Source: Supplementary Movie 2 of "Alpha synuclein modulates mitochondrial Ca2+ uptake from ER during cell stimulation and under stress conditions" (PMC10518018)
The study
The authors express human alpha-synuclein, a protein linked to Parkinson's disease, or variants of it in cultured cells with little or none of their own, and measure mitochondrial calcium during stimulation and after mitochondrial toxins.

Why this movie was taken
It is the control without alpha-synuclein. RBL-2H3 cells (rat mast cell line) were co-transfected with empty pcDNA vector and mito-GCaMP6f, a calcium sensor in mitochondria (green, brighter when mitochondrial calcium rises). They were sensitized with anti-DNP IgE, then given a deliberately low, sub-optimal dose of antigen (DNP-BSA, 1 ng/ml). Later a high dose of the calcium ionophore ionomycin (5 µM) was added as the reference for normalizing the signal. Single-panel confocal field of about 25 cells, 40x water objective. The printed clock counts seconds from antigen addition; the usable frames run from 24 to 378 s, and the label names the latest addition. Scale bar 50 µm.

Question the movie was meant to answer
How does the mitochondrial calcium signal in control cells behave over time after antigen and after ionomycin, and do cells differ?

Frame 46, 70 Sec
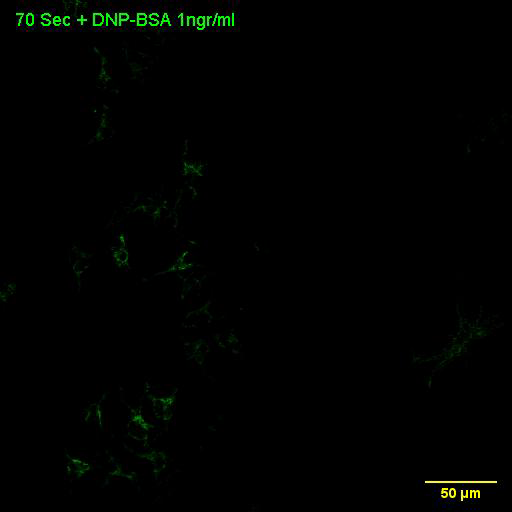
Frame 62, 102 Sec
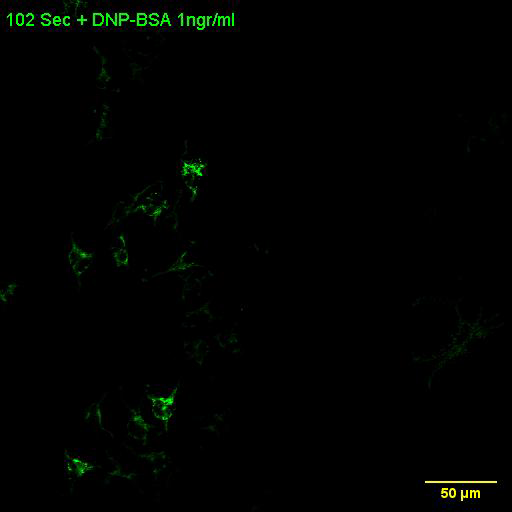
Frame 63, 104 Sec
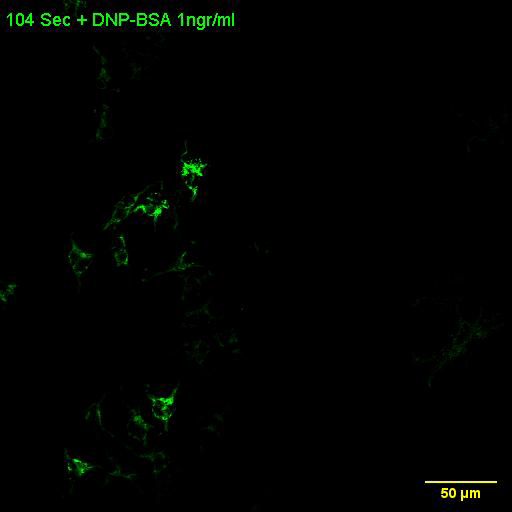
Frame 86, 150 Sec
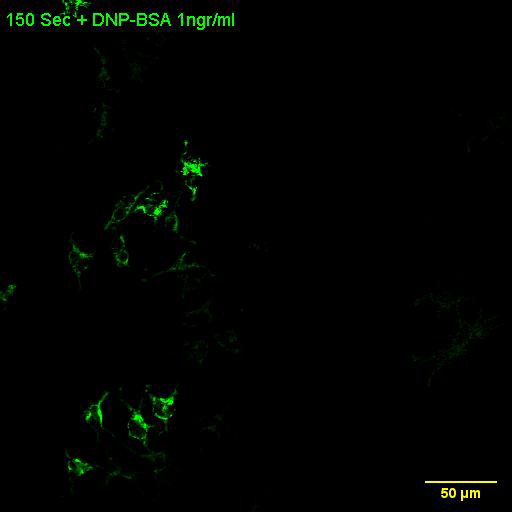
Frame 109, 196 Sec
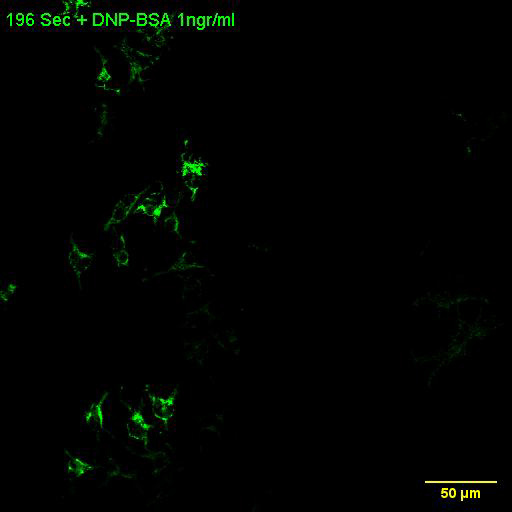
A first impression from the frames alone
Matrix calcium climbs like a ratchet: abrupt steps separated by holds, with almost no decay between steps. Seen: individual cells rise within about 2-4 s, hold, then rise again (edge cell at 48-52, 70-72 and 86 s; dim upper cell at 242-246, 274-278 and 324-330 s; column cell at 252-254 and 274-276 s). The signal does not return toward rest between steps. Established: FcεRI stimulation often gives repetitive cytosolic calcium spikes, and MICU-gated uniporters respond to calcium thresholds. Inference: the mitochondria may count discrete ER releases because NCLX efflux is slow compared with the interval, so a weak stimulus is integrated into a stored level. The alternative is a cytosolic plateau that itself rises in steps. The notes describe steps, but integration versus step-tracking is not resolved.

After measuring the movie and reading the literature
Mitochondrial calcium climbs in steps without falling back
After a weak allergic trigger, mitochondrial calcium in many single mast cells rises in sudden steps and usually falls little between them, and this movie, posted as the control, matches the paper's own printed trace for cells carrying alpha-synuclein.

What would settle the mechanism is missing: no cytosolic signal was recorded with these movies, and NCLX was not manipulated. So the steps are shown; their cause is not.

The staircase is real but not universal. In Movie 2, 13 of 21 regions take two or more abrupt upward steps, 6 take one and 2 take none; in Movie 1 the counts are 13, 3 and 2 of 18. Large steps finish within about 2-6 s. Movie 2 has 39 upward steps against one downward, and Movie 1 has 36 against one. The informative holds are those followed by a further rise, because the sensor had room left. Of 36 in both movies, 31 exclude a decay faster than tau 40 s and 21 exclude tau 100 s; 8 fall significantly and 4 rise. One Movie 1 cell plainly decays. 'Little decay' is fair; 'no decay' is not.

Drift is under half a pixel, and both non-responding cells lack jumps at the tested step times, so a field-wide artefact is excluded. Different mitochondria switching on in turn contributes in three regions, but in seven of seven tested regions 52-84% of pixels rose at both of two consecutive steps. Many final plateaus sit at the ionomycin ceiling and say little.

The identity of the cells is doubtful. Movie 2 reproduces the printed Wt-syn trace and Movie 1 the printed Control trace (r 0.996 and 0.997), and the crossed pairs fail. In Movie 2, 15 of 17 regions pass the paper's response criterion, as in its Wt-syn sample. Movie 1, at 12 of 18, responds more than the published control average. I infer that the movie files were exchanged on posting; the figure's conclusions are untouched. The steps occur in both.

The best account is summation of brief ER calcium deliveries. The same laboratory reports antigen-evoked cytosolic oscillations at compatible intervals, at a higher dose. A lasting cytosolic or contact-site step remains a serious rival; Supplementary Fig. 3 gives cytosolic end-points only. Matrix calcium oscillates in leukotriene-stimulated RBL mast cells, which speaks against slow efflux as a fixed property.

The paper reports end-points and bimodality, not staircases. Summation is known in beta cells. What remains is a new case in antigen-stimulated mast cells, to be tested by two-colour imaging with NCLX blocked or overexpressed.

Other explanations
1. Stepped or lasting cytosolic (or ER-mitochondria contact-site) calcium that the matrix follows: about 28%. For: external calcium present, no cytosolic channel in these movies, sizeable cytosolic responses in Supplementary Fig. 3. Against: antigen-evoked cytosolic oscillations reported.

2. Regional recruitment or merged cells: shown in part for topL, the column cell and the right-hand network; about 12% as the main cause. Against: 52-84% of pixels rise at consecutive steps in 7 of 7 ROIs tested. Adjacent unresolved mitochondria switching separately remain possible.

3. Sensor saturation: likely for many final holds (many Movie 2 ROIs end at 0.85-1.04 of ionomycin). Cannot explain the 18 inter-step holds at ROI level.

4. Matrix pH or calcium-phosphate buffering: not testable; under 5%.

5. Focus, drift, splicing or display artefact: rejected; focus jumps occur only at the two additions.

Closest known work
Nearest: PMC3631125 (passages opened), pancreatic beta cells. Matrix increments 'failed to relax to the baseline' between bursts and summed. Same: summation of discrete matrix increments. Differs: imposed electrical bursts, voltage-gated entry, not receptor-driven mast cells.
PMC4086884 (passages opened): RBL mast cells, leukotriene C4; matrix oscillations closely mimic cytosolic ones in number and frequency. Same: related cells, discrete events. Differs: oscillation, not a staircase; other agonist and sensor.
PMC5765001 (passages opened): RBL-1; matrix oscillations and NCLX; decay half-time 18.6 s in permeabilised, depolarised preparations after BAPTA. Differs in preparation; suggests efflux can be fast.
PMC4133723 (passages opened): antigen-evoked cytosolic oscillations in RBL cells; no matrix recording in passages read.
PMC8578705 (abstract only): quantal IP3 receptor release.
From memory, untested: Csordas and Hajnoczky on quantal ER-to-mitochondria transfer in RBL-2H3; not returned by search.
Left as new: the antigen-driven, mostly non-decaying single-cell matrix staircase in RBL-2H3 cells, in 26 of 39 ROIs over two fields.

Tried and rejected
Focus, drift or display jumps: rejected. Whole-ROI saturation for inter-step holds: rejected; kept for final holds. Pure regional recruitment: not supported as the sole cause in 7 of 7 ROIs, kept in part for three. 'Near-lossless' holding: withdrawn, since 8 of 36 inter-step holds fall significantly and only 21 of 36 exclude tau 100 s. Cell-to-cell synchrony: not repeated in Movie 1. Blindness to decay: rejected by injected decays and by a decaying Movie 1 cell. Comparing absolute calcium between cells: not attempted, because the background is clipped and the sensor is not ratiometric.

